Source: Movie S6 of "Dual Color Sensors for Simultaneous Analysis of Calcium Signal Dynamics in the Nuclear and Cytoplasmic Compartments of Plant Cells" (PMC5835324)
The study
The authors build two-colour genetically encoded calcium sensors (GECOs) to record calcium in the nucleus and cytoplasm of the same plant cell, and test them in Medicago truncatula and Arabidopsis thaliana roots given biotic and abiotic stimuli.

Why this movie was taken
It tests cold as a stimulus. It shows the elongation zone of a 6-day-old Arabidopsis root stably expressing NRCG-GECO1.2: red R-GECO1.2 in nuclei, green G-GECO1.2 in cytoplasm, each brighter when calcium rises. It is a single panel with the two channels overlaid, from a Nikon ECLIPSE FN1 microscope with an image splitter. Cold medium is perfused; a label gives the condition ("Room temperature" in the first and last frames). In the matching figure cold ran from 08:15 to 09:09, probably the same recording. The printed clock (min:sec) runs from 07:27 to 09:48; images were taken every 2 or 3 s. No scale bar is visible in the first and last frames.

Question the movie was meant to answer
Does calcium in the cytoplasm and in the nuclei change around cold perfusion, and if so when, where and how strongly?

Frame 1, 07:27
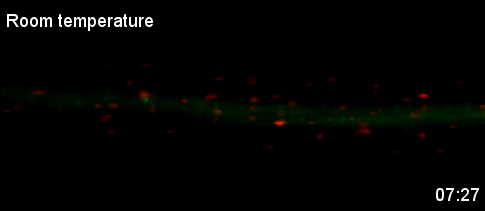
The root is at rest before the chill, its cells holding free calcium low in both compartments. In the elongation zone, each growing cell stretches along the root axis, with a large vacuole normally pressing the cytoplasm into a thin layer. From other work, pumps and exchangers keep cytosolic calcium near 100 nM against much higher levels in the wall and vacuole, so opening channels can raise it within seconds. Cold is known to trigger such influx in plants, though how cells sense it is still debated. Calcium could reach the nucleus through nuclear pores or from nuclear envelope stores; imaging both compartments tests whether, and when, the nucleus follows.

At room temperature, cytoplasmic G-GECO1.2 is faint and confined mostly to a strip along the root's core, probably the stele, where narrow cells pack more cytoplasm into the light path; some autofluorescence is possible. Nuclei flanking that strip, probably in cortex and epidermis, carry R-GECO1.2 while their cytoplasm is almost dark, consistent with low calcium in a thin layer. Most nuclei are dim and a few bright. Because these sensors report by intensity alone, that spread may reflect expression or focus rather than calcium, so each nucleus must serve as its own baseline.

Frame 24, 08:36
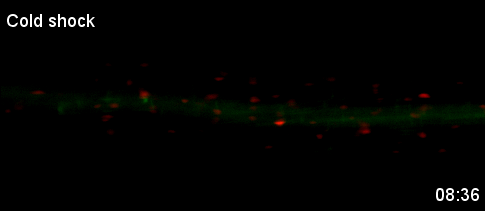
The root's cells are just beginning to let calcium into their cytoplasm, and only in a few places. G-GECO1.2 holds steady through the remaining room-temperature period and is still at baseline at 08:24, so the resting state is stable. By 08:36, about 20 s after the cold label appears at 08:15, G-GECO1.2 has brightened in a small patch at the edge of the core strip and around a cluster of nuclei nearby, all toward one end of the imaged stretch. The rest of the strip is essentially unchanged.

Probably channels in these cells' membranes have opened as they cooled, letting calcium in faster than pumps remove it. The lag may be mostly the time cold medium takes to arrive and chill the tissue, and the uneven start could reflect which cells cool first or differences in sensitivity. The nuclei beside the early patches keep their position and their R-GECO1.2 signal, give or take a few per cent, so they give no sign yet of a nuclear rise. One outer nucleus elsewhere brightened by about a third between 08:18 and 08:27, before any visible cytosolic change around it. It could be an early nuclear event, but it shifted slightly at the same time, so a small local movement may explain it.

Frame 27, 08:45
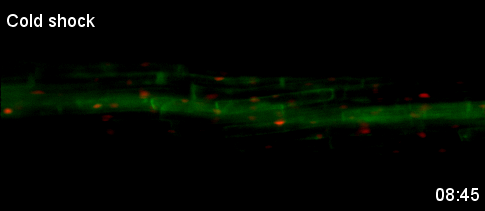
Cytosolic calcium is now rising across most of the imaged elongation zone, cell by cell rather than as one smooth front. At 08:39 G-GECO1.2 picks out a few elongated cells separated by dim neighbours. By 08:42 more cells along the files have joined, and by 08:45 nearly the whole central strip and many flanking cells are bright, mostly on one side. Each cell probably crosses its own cooling threshold and opens calcium channels; uneven chilling or focus could explain the weaker side, and cell-to-cell signalling remains possible. Flanking cells brighten as thin outlines and end bands, as expected for cytoplasm squeezed around a vacuole.

The abrupt, square-ended blocks, nearly as wide as the strip, mean it includes broad elongated cells as well as narrow stele cells.

The first nuclei join almost at once. One lying within the earliest-responding block brightens in R-GECO1.2 at 08:39, only about 3 s after the first cytosolic signal around it, and is up more than twofold by 08:42. A second, at the end of the stretch, more than triples between 08:39 and 08:42, and a third, in the outer tissue, more than doubles by 08:45. Cytoplasm without nuclei shows almost no R-GECO1.2 signal, so these are probably true nuclear rises. Most of the other nuclei, about 40 of 50, have not yet moved, so the nucleus can follow the cytosol within seconds but generally starts later.

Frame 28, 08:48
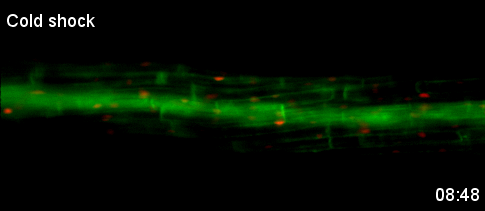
The calcium rise has now spread to nearly the whole imaged root within three seconds, so the cells are responding almost together. G-GECO1.2 more than doubles along most of the central strip, somewhat less at the sharper end, and the square-ended blocks merge into one continuous, finely streaked band. That suggests narrow stele cells beneath the broad ones have joined in, though widefield light from several depths overlaps here. Cells on the weaker flank also show their outlines and end walls, so that side was probably delayed rather than unresponsive. Influx is presumably outpacing pumping in nearly every cell, since no clear local fall appears.

Nuclei are joining too, but fewer of them. About 15 of some 50 traceable nuclei are now clearly above their resting R-GECO1.2 signal. An outer nucleus on the early-responding flank climbs from just over twice to nearly four times its resting level, another on that flank nearly doubles since 08:45, and a third at the edge of the opposite flank begins to rise. These lie clear of the bright strip, so overlapping cytoplasm cannot account for them. Most other nuclei still hold, which makes the nuclear response slower to recruit than the cytosolic one.

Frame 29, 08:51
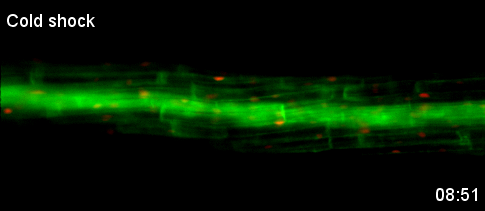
Cytosolic calcium is still climbing across the root, so influx still outpaces removal in most cells about 15 s after the first visible rise. G-GECO1.2 brightens by roughly half again along the whole central strip, and more of the outer cells on the late-responding flank show clear cytoplasm, confirming that they were delayed. The broad cell ending at a bright cross-wall stays brighter than the region beyond it although both rise, which could reflect differences in calcium, sensor expression or depth between cells.

A few end bands on the early-responding flank have dimmed, supporting the idea that some cells are already clearing calcium while their neighbours rise.

Nuclear calcium is rising in step with this in a growing minority of cells. About 20 of 50 nuclei now exceed their resting R-GECO1.2 signal. One at the edge of the late flank goes from near rest to about threefold in three seconds, and two on the early flank reach about 2.5 and 4.5 times their starting level. The nucleus at the end of the stretch, which led the response, has passed its peak and is dimming, so a nuclear transient can turn over within about ten seconds. The pair of nuclei flanking the sharper end has not yet changed. Each nucleus therefore seems to keep its own timing, probably set by when its own cell responds.

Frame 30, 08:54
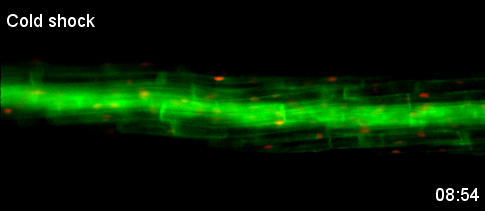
Cytosolic calcium has now split into two phases: it is still rising in the cells of the central strip but falling in some outer cells. G-GECO1.2 gains by roughly a fifth along most of the strip and by nearly a third at the sharper end, where a cross-wall between two elongated cells now stands out, so those later cells are taking in calcium faster than they remove it. The steps are smaller than before, as expected on the approach to a peak. Several end bands in the outer files fade, as expected if pumps and exchangers there are catching up.

The nuclear response is broadening. About half of the traceable nuclei now exceed their resting R-GECO1.2 signal. One near the edge of the late flank more than doubles within this interval, and others within the blurred half and on the early flank also gain, several of them away from the bright strip, so overlaid cytoplasmic signal is not the cause. Other nuclei, including the pair flanking the sharper end, are still near rest. The leading nucleus at the end of the stretch keeps falling. Positions stay constant while neighbours behave differently, so a shared focus change is unlikely; these look like separate nuclear calcium transients, most of them starting later than the cytosolic rise.

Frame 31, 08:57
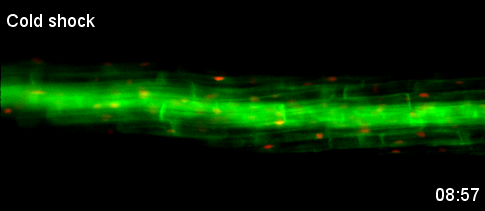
Cytosolic calcium reaches its overall peak now, about 20 s after the first rise and 40 s after the cold label appeared, but cells are still entering and leaving the response at different times. G-GECO1.2 brightens further toward the sharper end, while the opposite end dims slightly, so the early cells there are probably already removing calcium as the late ones fill. In an outer file on the late-responding flank, an end band between two elongated cells strengthens sharply from a faint trace at 08:54. Nearby nuclei hold their positions, so this is probably a cell just entering its own rise. End bands on the early flank fade a little, which fits unsynchronised, cell-by-cell timing.

The nuclear response is now widespread and still growing as the cytosol peaks. About 33 of 50 nuclei exceed their resting R-GECO1.2 signal. On the late flank one nucleus nearly doubles in this step to about 2.5 times rest, and another reaches over four times rest; one in the blurred half climbs to almost three times. At the same time nuclei that rose first, such as those at the end of the stretch and at the flank edge, are past their peaks. Nuclear calcium therefore rises strongly in most cells, but with a wider spread of timing than the cytosol.

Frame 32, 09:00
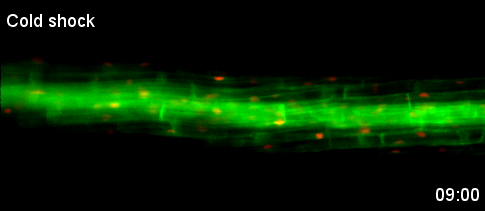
The root is starting to clear the calcium it took in, although the cold label is still on. G-GECO1.2 dims most at the more blurred end of the imaged stretch, by about a tenth in the central strip, and by a few per cent through the middle, while the far sharper end is still gaining slightly. Nuclei hold their positions, so a focus change is unlikely. Decline during continued chilling suggests that influx channels are closing or desensitising while pumps and exchangers return calcium to the wall and vacuole. In Arabidopsis, both the cooling rate and the final temperature are reported to shape cold sensing (PMC5765038), so a transient that fades in sustained cold would be expected if the rate matters most here.

Outer cells remain out of step: along one flank some end bands brighten while a neighbouring one fades.

Nuclear calcium goes on rising as the cytosol turns down. A nucleus on the late flank passes three times its resting R-GECO1.2 signal, one in the blurred half reaches more than three times, and others are just beginning. Nuclei that started early lose signal; one outer nucleus drops by about two fifths in this single step, so briefly that local movement could be involved. Rising and falling nuclei side by side point to separate, cell-specific transients.

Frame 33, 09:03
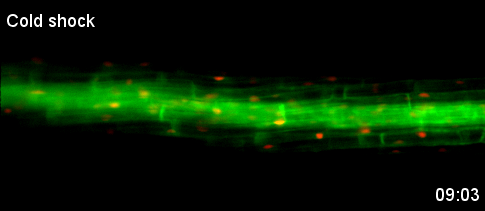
Calcium clearance now spreads along the root's core while the cold continues, so removal is overtaking influx in more cells. G-GECO1.2 keeps falling at the blurred end and now also dims clearly through the middle of the central strip, with only a small loss at the sharper end. Nuclei stay in place, making a focus shift less likely.

The cells still keep separate timing. At the blurred end, one broad cell holds its cytosolic signal as its neighbours fall, so its square end now stands out, and an adjoining outer band brightens slightly. On the opposite flank, a few end bands strengthen while another fades, consistent with late cells still filling.

The nuclei move the other way. Twelve or so are still gaining R-GECO1.2 while about seven fall, and roughly four in five now exceed their resting level, their mean signal being about twice rest. One of the pair flanking the sharper end, steady until a few seconds ago, jumps to nearly three times rest in this step, and an outer nucleus on the same flank recovers most of the signal it lost at 09:00. These gains come while cytoplasmic signal in the strip is dropping, so overlap cannot produce them. In many cells the nucleus is therefore filling or still holding calcium as the cytosol empties, probably because exchange through pores or with the nuclear envelope runs behind.

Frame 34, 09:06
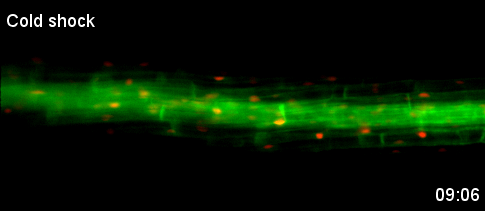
Calcium clearance has become general: cells along the whole imaged root are now lowering cytosolic calcium together while the cold label is still on. Overall, G-GECO1.2 has lost nearly a third of its peak rise. It dims most clearly in the blurred half of the strip, including the broad cell that held its signal at 09:03, and more gently toward the opposite end. Most end bands on the outer flanks that were still strengthening also fade, so even the late cells appear to have passed their peak. Bleaching is unlikely, because the signal was stable before the chill.

Removal therefore wins even though cold should slow the pumps, which suggests that influx has largely shut off.

The nuclei as a group are at their maximum now, about 9 s after the cytosol. Some 40 of 50 exceed their resting R-GECO1.2 signal, averaging about twice rest, and late starters balance those that are falling. Two outer nuclei just beginning their rise gain clearly: one in the blurred half reaches three times rest, and the one flanking the sharper end on the late side reaches the top of the display range. Such gains against a falling cytosol show that the two compartments are out of phase. In tobacco cells, nuclear calcium is reported to peak seconds to minutes after cytosolic calcium, depending on the stimulus (PMC5613247), so a delay of this kind has precedent.

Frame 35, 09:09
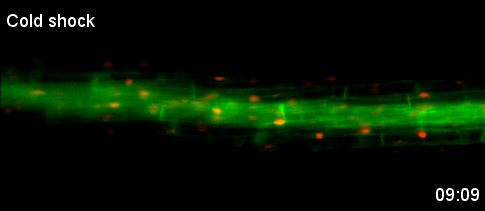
The root's cells keep clearing cytosolic calcium at a steady pace, and they are still doing so without rewarming. The figure's cold period ends at about this moment, and fresh medium would need time to reach the tissue, so the decline since 09:00 began and progressed in the cold. This strengthens the view that the cells adapt, with influx closing while pumps and exchangers keep working.

G-GECO1.2 is now at a little over half of its peak rise. It dims again most strongly in the blurred half of the strip, and more gently toward the sharper end, which stays brightest. A cross-wall in the blurred half now fades clearly too, as do end bands in the outer files, so cytoplasm at the cell ends is also losing calcium.

Nuclear calcium is turning over more slowly. Early nuclei, such as those on the flanks that peaked around 08:54 to 08:57, are falling, but late ones still climb: an outer nucleus in the blurred half reaches about four times its resting R-GECO1.2 signal, and one above the middle of the strip more than doubles its resting level. The two sharper-end nuclei are both strongly raised. The group average is only just past its peak, so nuclei are retaining or still gaining calcium while the cytosol has already lost almost half of its rise.

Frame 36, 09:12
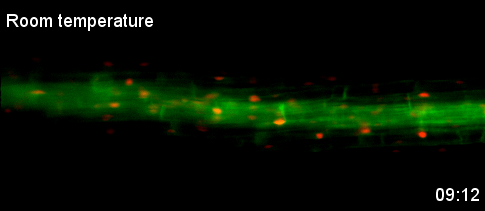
The root's cells continue to clear cytosolic calcium as the perfusion switches back to room temperature, with no visible break in the decline. G-GECO1.2 dims along the whole central strip, in the cell bodies, at the cross-wall in the blurred half and in most outer end bands. The sharper end, which had faded only gently, now loses signal clearly too, so its cells are catching up with those that cleared first. The label has only just changed and the tissue is probably still cold, so this step most likely continues the clearance begun during chilling. Warming should later help the pumps, but that cannot be judged yet.

One end band in an outer file holds its signal, or gains slightly, while its neighbours fade, so at least one cell still appears to be on its own schedule.

The balance among nuclei now tips toward recovery: about twice as many lose R-GECO1.2 as gain it. Outer nuclei that peaked early approach their resting level, while a few late ones still climb, including the nucleus above the middle of the strip and the one flanking the sharper end on the early side. About four in five remain above rest. The nuclei are therefore beginning to fall some 12 s or more after the cytosol did.

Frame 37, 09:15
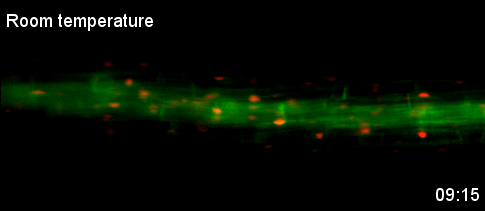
The root's cells keep pumping cytosolic calcium down, now at much the same relative pace everywhere: G-GECO1.2 loses about a quarter of its remaining rise in these three seconds at both ends. The absolute drop is largest at the sharper end, in the streaked central strip and an end band beside it, simply because those cells peaked later and had more left to lose. A shared fractional rate suggests similar removal by pumps and exchangers with little influx left, so the cells differ mainly in when clearance began. Returning warmth may be starting to speed the pumps, but the fall shows no break that would separate this from clearance begun in the cold. No new cytosolic rise has followed the switch so far.

The outer end band that held its signal at 09:12 still stands out clearly from its fading neighbours.

Most nuclei that had risen are now falling in R-GECO1.2, including those on the late flank and in the blurred half of the strip that peaked from 09:00 onward. A few still gain, among them the outer nucleus in the blurred half, the one above mid-strip and the sharper-end nucleus on the early side. About three quarters of the nuclei remain clearly above rest, whereas the cytosol has lost two thirds of its rise, so the nuclear transients last longer.

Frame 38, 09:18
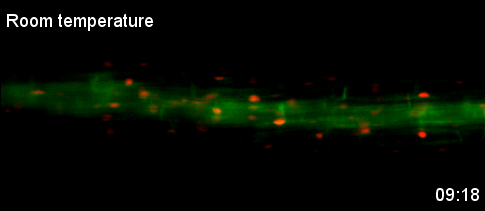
The root's cells keep lowering cytosolic calcium, about 9 s after the switch to room-temperature medium, with no new rise. G-GECO1.2 is down to about a quarter of its peak rise. It again drops most at the sharper end, where the fine streaks in the central strip soften toward the level of their surroundings. One streak along the strip's margin fades less and now stands out, so the cell or file behind it may be clearing calcium later, or may simply hold more cytoplasm or sensor. The blurred half and most outer end bands also dim. Outlines and end bands still mark some outer cells that were almost dark at rest, so recovery is incomplete.

The two bright nuclei flanking the sharper end sit far above their starting R-GECO1.2 signal, at roughly three times and one and a half times rest and near or at the display limit, while cytoplasm between them empties. They therefore carry late, long nuclear calcium rises that the display may even understate. The outer nucleus in the blurred half is also still near its maximum, about five times rest. Many other nuclei keep falling, but around three quarters are still raised. Nuclear recovery clearly trails cytosolic recovery.

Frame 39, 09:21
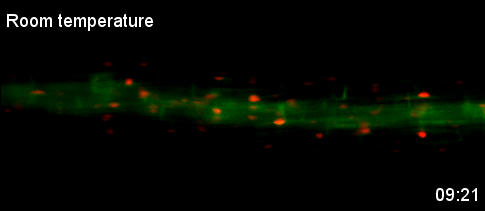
The root's cells are still removing cytosolic calcium about 12 s after the switch, with neither a second rise nor a sudden speeding of recovery. G-GECO1.2 dims along the whole strip, again most visibly at the sharper end, and is down to about a sixth of its peak rise. The streak along the strip's margin fades with it but still outshines its surroundings, perhaps because the cell or file behind it has more cytoplasm or sensor, or a later start to clearance. The thin outline and slanted end wall of an outer cell on the same flank are sinking toward the dark resting state, as expected when pumps and exchangers empty a thin cytoplasmic layer.

Most nuclei change little in this step, but they pause at a raised level rather than at rest: about 35 of 50 still exceed their starting R-GECO1.2 signal. The outer nucleus in the blurred half and the one above mid-strip are at about five and three times rest, and the pair flanking the sharper end is at the display limit. Because dimmer nuclei below that limit show the same delay, the late nuclear plateau is not just a display effect. With the cytosol nearly cleared, these nuclei are probably still exchanging or pumping out calcium of their own.

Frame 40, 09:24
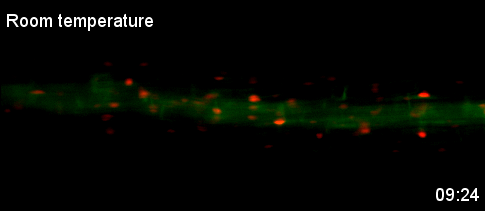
The root's cells are bringing cytosolic calcium down toward rest along the whole imaged stretch, and differences between cells are flattening. G-GECO1.2 falls in both the blurred half and the sharper end, where the broad bright region at the far end and the streak along the strip's margin sink closer to their surroundings. About a tenth of the peak rise remains. The decline also steepens a little: the strip now loses a third or more of its remaining rise in three seconds, against about a quarter in earlier steps. Coming some 15 s after the switch, similar to the lag before the cold response, this could be rewarmed pumps working faster, although the sensor's steep, non-linear response at low calcium could give the same shape.

Nuclei now start a shared fall. About a third of those that responded lose R-GECO1.2 clearly in this step and none clearly gains, in the blurred half, along the strip's margin and on the flanks alike. The outer nucleus in the blurred half begins to come down from its maximum. Some two thirds of all nuclei are still above rest, so the nuclear decline follows the cytosolic one by many seconds rather than being absent.

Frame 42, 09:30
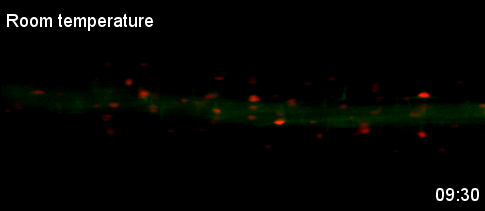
The root's cells are nearing the end of their calcium clearance, and the cytoplasm is returning to its pre-chill pattern: a faint strip along the core with nearly dark cells outside it. G-GECO1.2 falls smoothly over these 6 s along the whole stretch, leaving only a few per cent of its peak rise. In the blurred half, an outer cell whose squarish outline was still visible at 09:24 sinks almost to background, so its thin cytoplasmic layer is probably close to resting calcium. The slanted end wall of another outer cell fades but remains visible, showing that recovery is not quite complete everywhere. Rewarming has still triggered no second cytosolic rise, which fits influx being tied to cooling rather than to any temperature change.

Nuclear calcium is now falling widely. The outer nucleus in the blurred half loses about a third of its R-GECO1.2 signal in these 6 s, the late-side nucleus flanking the sharper end a similar share, and several in and beside the strip about a fifth to a third. Some nuclei that rose early are already back at their starting level, which argues against uniform bleaching. About half of all nuclei still exceed rest although the cytosol has nearly recovered, and a few outer ones are only now edging upward, so the compartments recover on different schedules.

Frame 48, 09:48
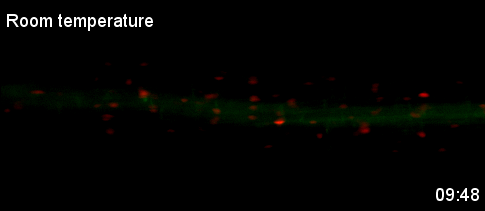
The root's cells have almost finished clearing cytosolic calcium, and most nuclei now complete their own recovery. G-GECO1.2 along the core nearly levels off by about 09:36 to 09:40, within one or two per cent of its peak rise above rest, and the slanted end wall of the outer cell sinks into the background, as expected when removal and residual influx approach balance. No second cytosolic rise follows rewarming.

R-GECO1.2 fades progressively in nearly all the nuclei that were still raised: the outer one in the blurred half falls from over three times rest to not far above it, the pair flanking the sharper end drops back to about its starting brightness, and the very bright one at the strip's margin comes down from the display limit to its resting level. The typical nucleus ends about a tenth above where it started. Uniform bleaching would not be so selective, so nuclear calcium is probably being cleared roughly 10 to 30 s after the cytosol's main fall. A couple of outer nuclei do the opposite and rise by up to half in this interval, after the cytosol has settled. These could be very late nuclear transients or slow local movement; one or two nuclei cannot separate the two.

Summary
At rest, the root's cells keep calcium low in both compartments: at 07:27 cytoplasmic G-GECO1.2 is faint along the core and most nuclei are dim. Cold probably opens influx channels. Cytosolic calcium first rises visibly in a few cells by 08:36, about 20 s after the cold label, spreads cell by cell, and involves nearly the whole imaged stretch by 08:48. It peaks at about 08:57. From 09:00 it falls while the cold label is still on, presumably as influx closes and pumps and exchangers take over. Half of the rise is gone by about 09:10, nine tenths by 09:24, and nearly all by 09:36 to 09:40. The fall runs through the return to room temperature (label by 09:12) without a second rise.

Nuclei respond too, strongly and in most cells, but with wider spread in time. The first brightens in R-GECO1.2 at 08:39, in the cell that responds first. About 15 of 50 traceable nuclei are raised by 08:48, about 33 by the cytosolic peak and about 40 at 09:06. Individual nuclei peak anywhere from 08:45 to 09:24 or later. Most are back near their starting level by 09:48, well after the cytosol.

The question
The movie answers yes for both compartments. Cytosolic calcium rises strongly and transiently along the core and in outer cells. Nuclear calcium probably rises in the great majority of cells: over 40 of 50 traceable nuclei reach at least 1.5 times their resting signal, the median about twofold and some four- to sixfold. All 12 nuclei lying clear of the bright strip rise, by about 1.3 to 6 times. Cytoplasm without nuclei shows almost no R-GECO1.2 signal, nuclei shift by less than a pixel, and neighbours rise and fall at different times, so overlap, shared focus drift and bleaching do not explain this. As a group the nuclei peak some 6 to 9 s after the cytosol. Compared with the G-GECO1.2 signal around it, a typical nucleus rises about 6 s later and falls about 9 s later, though that surrounding signal mixes several depths. Strength cannot be given as concentration, because these are display intensities from single-wavelength sensors, the dark end is cut off, and a few of the brightest nuclei reach the display limit. There is no perfusion-only control; in Arabidopsis, adding room-temperature solution alone gives small rises that may be mechanical (PMC5765038).

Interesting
Nuclei lag and outlast the cytosol, by anything from about 3 s to tens of seconds. This could reflect cell type, pore exchange or separate envelope stores; in Arabidopsis roots, cytosolic and nuclear responses to salt and osmotic stress are reported to be independent (PMC5613247). I am confident of the delay as a group effect, moderately so for single cells; test with confocal stacks, a calcium-insensitive nuclear marker, nuclear calcium buffering and nuclear channel mutants such as *cngc15*.

Neighbouring cells start at different times, with sharp boundaries at cross-walls (08:39 to 08:45). Cells may have individual cooling thresholds and need not relay a wave. I am confident of the asynchrony, less so of the cause; test with controlled cooling ramps, local temperature measurement and plasmodesmal blockers.

Calcium falls before rewarming, and rewarming triggers no visible second cytosolic rise. The cells may sense cooling rate, on which the Arabidopsis calcium response is known to depend (PMC9516774), and then desensitise. Clearance steepens slightly about 15 s after the switch, perhaps as warmed pumps speed up, but sensor non-linearity could do the same. I am confident of the timing relative to the label, but tissue temperature is unknown. Test with long cold holds, different ramps and repeated pulses, alongside a perfusion-only control.

